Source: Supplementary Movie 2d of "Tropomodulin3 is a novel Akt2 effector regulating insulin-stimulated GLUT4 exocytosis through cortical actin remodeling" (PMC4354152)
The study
The authors use cultured mouse 3T3-L1 adipocytes to ask how insulin signalling through the kinase Akt2 relates to the actin cytoskeleton and to delivery of the glucose transporter GLUT4 to the cell surface. They focus on Tropomodulin 3 (Tmod3), a protein that caps the pointed end of actin filaments.

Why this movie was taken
It is one of a set comparing cells with and without insulin, after knockdown of Tmod3 and re-expression of mutants. Here endogenous Tmod3 is knocked down by shRNA and replaced with shRNA-resistant Tmod3-S71D, in which serine 71 is changed to aspartate to imitate phosphorylation. The cell was serum starved for 2 h, then given 100 nM insulin at time zero. Red is Lifeact-tdTomato, a marker of filamentous actin. Imaging is by TIRF microscopy, which shows only about the 200 nm nearest the coverslip, so the view is of the underside of the cell. Single panel; one image every 15 s for 30 min at 37 °C. No clock or scale bar is visible in the two frames checked.

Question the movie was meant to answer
Does filamentous actin near the plasma membrane change over time after insulin in a cell carrying Tmod3-S71D, and if so, where and how?

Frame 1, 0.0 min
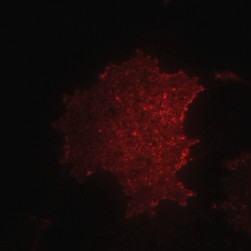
This adipocyte holds most of its GLUT4 in internal vesicles until insulin, acting through PI3K and Akt2, sends them to the plasma membrane. Beneath that membrane lies a cortex of short, turning-over actin filaments, which other work suggests must be remodelled for vesicles to dock and fuse efficiently. Tmod3 caps the filaments' slow-growing pointed ends, limiting subunit loss there and so helping to set filament length and stability. Here the only intended Tmod3 is S71D, which mimics phosphorylation at serine 71. The test is whether cortical actin still responds to insulin when that switch is held "on"; a mimic could also raise actin beforehand, or reproduce the phosphorylated state only partly.

At insulin addition, the starved cell is spread and attached, its basal cortex already carrying F-actin as a fine meshwork of Lifeact puncta with scattered brighter foci, probably small actin patches or adhesion-linked clusters. No thick stress fibres cross the base. Actin is richer in the half facing the neighbouring cell and along its margin, where inward-curving edges between pointed corners suggest cortical tension between adhesions. Part of that asymmetry could reflect closer membrane–coverslip contact, since TIRF brightness depends on distance. This is the baseline; no response can be judged yet.

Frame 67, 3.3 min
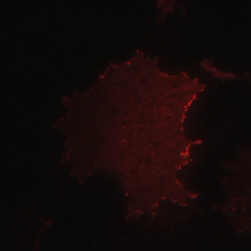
The cell dismantles much of the F-actin under its base, in a delayed but fast step. For about two minutes the Lifeact meshwork persists, with modest brightening and shifting foci. Then, between roughly 2.2 and 3.3 min, most puncta vanish, leaving a weak, nearly uniform signal, probably mostly unbound Lifeact plus sparse filaments. Actin along the margin facing the neighbour survives as a beaded rim, and the footprint barely changes, so the cell has not detached or contracted.

The delay fits the time insulin signalling needs to build up. In other work, insulin activates Rac and cofilin; cofilin-driven severing could clear basal filaments while Rac-driven assembly sustains actin at the edge. Adjacent cell processes spread over the same minutes, consistent with a shared stimulus. Thus S71D has not frozen the cortex, though its specific contribution cannot be judged here. Bleaching would be more gradual, and the crisp rim argues against simple defocus, but a slight lift of the central membrane could contribute.

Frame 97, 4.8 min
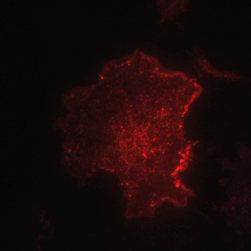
The cell now rebuilds F-actin, first at its edge and then across its base, so the earlier clearing was a transient step in remodelling. By about 3.8 min the beaded rim is joining into continuous bands, and thin, smooth lamellipodia then fill some of the recesses between the pointed corners. From about 4.1 min, Lifeact puncta reappear under the cell, multiply and merge into a dense central meshwork by 4.8 min. Ruffle-like actin also thickens along part of the margin facing the neighbour.

The smooth sheets suggest branched, Arp2/3-driven assembly, which in other work insulin promotes through PI3K and Rac. The basal puncta are probably new cortical nucleation sites; filaments severed earlier could have supplied monomers and free barbed ends. Discrete puncta brighten far more than the diffuse signal, and neighbouring cells do not brighten alike, favouring polymerisation over refocusing, though local membrane approach could add. S71D therefore permits reassembly; whether pointed-end capping shapes it needs the control cells.

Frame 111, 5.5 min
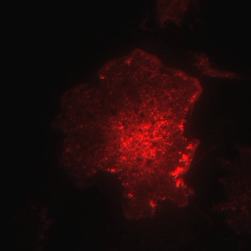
The cell now concentrates cortical F-actin in one broad zone under its centre while its edge keeps spreading. From 4.8 to 5.5 min the central Lifeact puncta brighten and join into a tighter network. The centre gains about 55% while the far side of the base gains about a quarter and stays sparse, so assembly is regional. The abrupt last step to 5.5 min is partly not biology, because neighbouring cells brighten by about 10% with it; the centre gains roughly twice as much, so local assembly is still needed. Small dark gaps persist in the mesh, perhaps where organelles press on the cortex.

Along the margin facing the neighbour, a smooth thin sheet pushes past the ruffle-like actin, which remains behind it as thick clumps, and much of the sharp rim elsewhere softens into a wider band. This fits Arp2/3-driven lamellipodial advance, with the clumps probably folded ruffles or adhesion-linked actin. In the centre, pointed-end capping by S71D could help new filaments persist, but that is a guess without controls.

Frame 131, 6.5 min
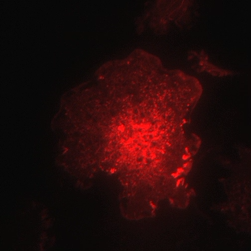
The cell keeps building basal F-actin outward from the central zone while its margin advances as thin lamellipodia. From about 5.9 min the Lifeact network fills in and widens, and one focus at its border grows into a compact patch. By 6.5 min a finer, weaker mesh also reaches the far side of the base, so assembly is no longer confined to the centre, though still strongest there. Small dark gaps remain in the mesh, consistent with organelles indenting the cortex. The diffuse haze rises too, so closer membrane contact probably still adds to the signal.

At the edge, pointed corners round into lobes with thin rims, as expected if branched-actin protrusion outpaces cortical tension. Facing the neighbour, the thick clumps separate into short bars that stay nearly in place as the sheet extends beyond them. This favours adhesion-linked bundles over the folded ruffles I suggested earlier. The cell beyond the upper margin also spreads, so the protrusive response is not unique to this cell.

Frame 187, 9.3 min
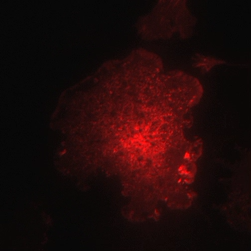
The cell passes its peak of central actin assembly and gathers what remains into a focus. The broad central zone holds to about 8 min, then contracts: its brightest core loses more than half its area between 6.5 and 9.3 min, leaving a compact Lifeact focus with fine strands radiating from it, most clearly toward the neighbour-facing margin. Crosslinkers or myosin are probably drawing filaments together and aligning them, although loss of the surrounding puncta would also unmask strands.

The mesh in the upper lobes holds its signal while the centre loses about a sixth, so the change is regional and not bleaching alone. A drop of about 10% in the last step is shared with neighbouring cells and should not be read as disassembly. The compact patch at the zone's border shrinks after 7.9 min and is no longer distinct by 9.3 min, so it was a transient assembly. S71D therefore does not lock the new network in place.

Protrusion becomes local: short spikes appear in the recess of the neighbour-facing margin around 7.9–8.3 min, followed by a small rounded lobe, while the overall footprint barely grows. The neighbour-facing bars break into smaller clusters, suggesting adhesion-linked actin is turning over.

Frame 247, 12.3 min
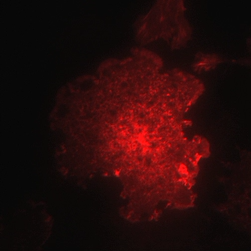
The cell sharpens its central actin focus rather than clearly building more actin. The focus is most compact between about 10.5 and 11.8 min, with strands still radiating from it, and then starts to broaden as bright Lifeact puncta spread across the base by 12.3 min. Filaments are probably being drawn in and crosslinked at a node, perhaps by myosin. The fine strands toward the neighbour-facing margin give way to a granular mesh, so any bundling there was short-lived. The brightening after 10.3 min is not evidence of a new central round: the centre gains about a fifth, but the rest of the base and the neighbouring cells gain a quarter to a third. The change in pattern is what shows real turnover.

The margin trades protrusion for retraction. The small lobe in the neighbour-facing recess collapses by about 9.8 min, leaving an actin-rich remnant, while the lobe just below expands and its clumps join into a chain. New foci grow from about 11 min in the opposite concave margin, perhaps adhesion-linked or contractile actin. Such turnover shows the S71D cell remains dynamic, without isolating the mutant's role.

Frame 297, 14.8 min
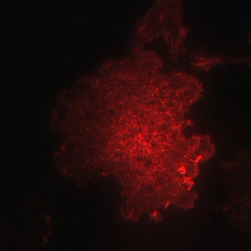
The cell loosens its central actin focus, so that gathering was a transient phase. From about 12.5 min the compact core opens into short strands that still share a centre at 14.8 min, while Lifeact puncta persist across the surrounding base. The centre also loses part of its share of the basal signal, so filaments are probably being severed, realigned or pulled outward from a crosslinked node. The overall fall of roughly 15–20% between 13.8 and 14.8 min says nothing about actin, because neighbouring cells dim by the same amount in the same steps.

The margin keeps remodelling locally. The neighbour-facing lobe creeps outward and turns angular, and a lower-edge notch fills in, leaving a short actin bar, while the clumps thin to a rounded patch and narrow bars. The main focus in the opposite concave margin is lost, so it was transient. The cell above extends fibre-containing processes toward this one, so motility is not specific to this cell.

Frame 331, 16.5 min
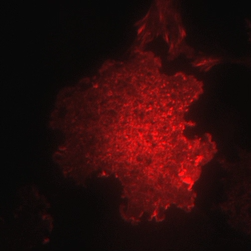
The cell finishes dispersing its central actin focus and returns to a distributed cortical mesh, about seven minutes after the focus first gathered. Its radiating strands lose their common core by about 15.6 min, and by 15.9 min short Lifeact segments and puncta cover the centre without a dominant node. Severing or loss of crosslinking, followed by local nucleation, would fit this change. The sudden rise at 16.5 min is not evidence of assembly: every part of the base gains about a fifth in a single step, and the neighbouring cells gain 13–19% with it, as a change in illumination or focus would produce.

Actin along the neighbour-facing margin is redistributed rather than simply lost. The rounded patch breaks up from about 15.4 min, while the bars just below it condense into a thick wedge, probably by local assembly or contractile gathering. The lower edge develops curved, actin-rich rims around small notches, suggesting ruffling or local retraction. The footprint otherwise barely changes, so remodelling continues without much net spreading.

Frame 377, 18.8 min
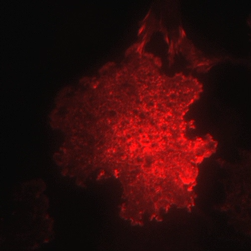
The cell keeps a dense, distributed central mesh and coarsens it modestly; a new phase of assembly is not established. The step in signal at 17.3 min is shared: the centre gains 12%, the far side of the base 10% and neighbouring cells 5–18%, after which the centre stays level to 18.8 min. What is local is the pattern. By 18.4–18.8 min Lifeact gathers into bright clusters and short links around dark gaps, which suggests crosslinking or local contraction of existing filaments, although a slight focus shift could exaggerate the coarsening.

Along the neighbour-facing margin, the thick wedge spreads into a curved band and actin fills the rounded lobe it borders, so the gathering was temporary. In the recess just above, the short spike rounds into a small cluster, probably a collapsed protrusion. New foci strengthen in the opposite concave margin, and the lower edge's curved rims break into small clumps. The footprint barely changes, so this is turnover rather than spreading.

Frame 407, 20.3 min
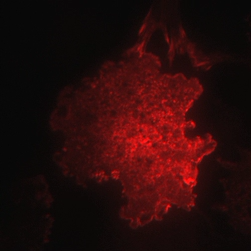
The cell shifts organised F-actin to its margin while its central mesh becomes little more than dimmer. The coarse Lifeact clusters persist to about 19.8 min. By 20.3 min the centre has lost about a fifth of its signal, but the far side of the base loses as much and neighbouring cells lose 11–31%, so no central disassembly can be read from it. The lower part of the base is the exception: it loses only about 4%, and its rims sharpen, which points to real redistribution toward that edge.

Along the lower edge, the small clumps join into continuous looped rims, as expected of renewed ruffling or small lamellipodia. In the neighbour-facing recess, the small cluster swells into a rounded lobe capped with actin, so calling it a collapsed protrusion was premature. Just below, the thick band thins to a narrow rim, and actin in the next lobe gathers into a compact patch at its tip. The foci in the opposite concave margin split into smaller bars, perhaps adhesion-linked actin turning over. The overall footprint barely changes.

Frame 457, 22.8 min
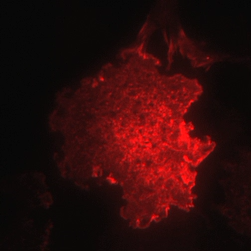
The cell gathers F-actin behind its neighbour-facing margin while its central mesh stays even. From about 21.1 min, Lifeact accumulates at the base of the small rounded lobe in the recess, and by 22.8 min it forms a thick band running into the larger lobe below. This gradual, local build-up suggests assembly plus contractile gathering. From about 21.6 min a short bar forms at the junction with the next lobe, whose compact tip patch later spreads into a wider network. Fine strands also run inward from this margin, perhaps bundles linking it to the basal cortex. The abrupt step at 22.8 min is not central assembly: the centre gains 16%, but so does the whole base, and neighbouring cells gain 11–20%, as a change in illumination or focus would produce.

On the upper margin, where a process of the cell above reaches this cell, an actin-rich rim brightens from about 22 min. In the opposite concave margin, the small bars merge into one wedge, while the lower edge's loops thicken into clumps. The footprint barely changes, so cortical remodelling remains active late after insulin.

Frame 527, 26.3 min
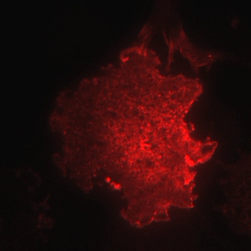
The cell regroups its central F-actin into a small node without a clear change in the amount of actin. The coarse mesh of clusters, short links and dark gaps holds to about 25.7 min. By 26.3 min a node of short strands stands out near the centre, close to where the earlier focus lay, probably through crosslinking or local contraction. The dimming in the last half-minute is mostly shared, since neighbouring cells dim by 3–13% and the centre keeps its share of the basal signal, so it should not be read as loss of a pulse.

At the neighbour-facing margin, the thick band in the recess narrows by 26.3 min, and the lobe below loses interior actin while keeping a thin rim. The bar at its base thickens into a compact patch, so actin is lost selectively. The wedge in the opposite concave margin fragments into beads after about 25.2 min as the adjoining looped rim disappears and the edge there recedes, suggesting local retraction. Near the cell above, a lobe rounds up with a curled, actin-rich rim, probably a ruffle. The rest of the footprint barely changes.

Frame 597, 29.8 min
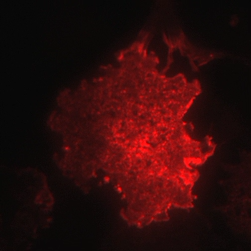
The cell goes on rearranging its central actin almost 30 min after insulin, but a further round of assembly is not shown. Its central node loosens into short, curved strands by 28.1 min, and Lifeact clusters then regather at nearly the same site from about 29 min. That repeated gathering and loosening suggests crosslinking or contraction at a preferred place. The rise of about a fifth after 28.0 min is largely shared, because the far side of the base and neighbouring cells gain 17% or more; only the lower part of the base gains noticeably more than the centre.

Along the neighbour-facing margin, the compact patch extends into a thick bar from about 28.6 min, while the region below fills with dense mesh. Above the recess, beads along the concave edge give way to a continuous actin band by 29.2 min, probably a tension-bearing bundle. The thin-rimmed lobe opens at its outer edge, suggesting partial retraction. The opposite margin's beads shrink and separate, and the curled rim near the cell above flattens into a jagged edge.

S71D therefore permits early clearing, reassembly and continued local rearrangement; whether it causes that pattern requires the matched controls.

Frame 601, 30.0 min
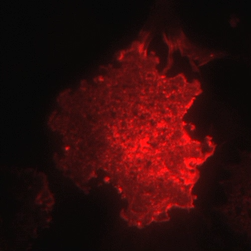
The cell's cortex is still rearranging in the last frame, so it has not settled 30 min after insulin. Central Lifeact clusters look larger and partly merged, but the centre gains only about 6%, as do the far side of the base and the cell above, so a new burst of central assembly is not shown. The clearest local gain is a cluster between the centre and the neighbour-facing recess, probably new nucleation or actin gathered from nearby.

The margin changes within the same step. The thick bar loses some of its solid core and becomes a looser curved band, while actin just below it strengthens, probably by local turnover. In the recess, a thin hooked protrusion curls into a compact knob. A focus brightens on the upper far margin as one of the opposite margin's beads dims.

With S71D, the late response is regional rearrangement on a cortex that stays richer in F-actin than at the start; one cell cannot show whether the mutant is responsible.

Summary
Insulin remodels the adipocyte's basal actin cortex through assembly, severing and crosslinking of short filaments; pointed-end capping by Tmod3 can tune filament lifetime. At 0 min, Lifeact marks a sparse punctate mesh, richer in the neighbour-facing half. The cell clears most of this mesh between about 2.2 and 3.3 min, keeping a beaded rim. From 3.8 min it rebuilds actin at the edge, then under its centre, while lamellipodia round its pointed corners by 6.5 min. The dense central network holds to about 8 min.

The centre then contracts into a compact focus with radiating strands, tightest at about 10.5–11.8 min and dispersed by 15.9 min. A distributed mesh follows, coarsening at times, with a small node near the same site at 26 and 29 min. Lobes, bars and bands along the neighbour-facing margin keep turning over, and the footprint grows by only about 15%. Basal F-actin signal ends at roughly twice its starting level. Insulin probably drives the early sequence through PI3K and Rac, which insulin activates in these adipocytes (PMC6861951), but neither was imaged.

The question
Yes, F-actin near the basal membrane changes after insulin in this S71D cell. The central signal halves by 3.3 min, then rises about fourfold from that minimum by 6.5 min, mainly under the centre. Later the actin is redistributed: the centre's share of the basal signal falls from about 8 to 16 min and then stays nearly level, while the lower and neighbour-facing regions gain. The interval from 2.2 to 4.8 min shows clearing and recovery; 0.0, 6.5, 11.0, 15.9, 22.8 and 30.0 min show the later changes in place and pattern. The sudden later rises and dips, such as at 14.0, 16.5, 17.3, 20.3 and 22.8 min, occur together across the base and in neighbouring cells, so they are not actin pulses.

The companion movies put this in context, one cell each. The unstimulated S71D cell shows no clearing and almost no gain, but has the same shared flicker. An insulin-treated control cell gains about 60% and also loses its puncta, near 7–8 min, before rebuilding. An insulin-treated Tmod3-knockdown cell gains about a third without clearing, and an S71A cell changes little. This favours an insulin response that S71D permits, but single cells cannot prove it, and no movie here shows GLUT4 delivery.

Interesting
First, the cell clears basal actin before rebuilding it. Severing might free monomers and barbed ends for the next network. I am confident of the loss, because puncta vanish while the rim stays crisp, and a similar loss in an insulin-treated control cell suggests it does not depend on S71D. Its cause is less sure. Co-imaging a membrane marker would test lifting; cofilin inhibition and a vehicle addition would test severing and handling.

Second, the central focus and the later nodes form at nearly the same place. A stable contractile or crosslinked site might draw filaments in repeatedly, perhaps near an internal organiser. I am confident of the first focus and less so of the later, fainter nodes. Myosin II inhibition, and co-imaging myosin, adhesions and the microtubule-organising centre, would test it.

Third, the cell above extends fibre-containing processes to this cell's upper margin, where actin-rich rims appear by 22.8 min and persist at 30.0 min. Contact might locally trigger ruffling or adhesion. The proximity is clear; signalling between the cells is a guess, as overlap could brighten the rim. Differently labelled cells, membrane markers and comparison with isolated cells would test it.

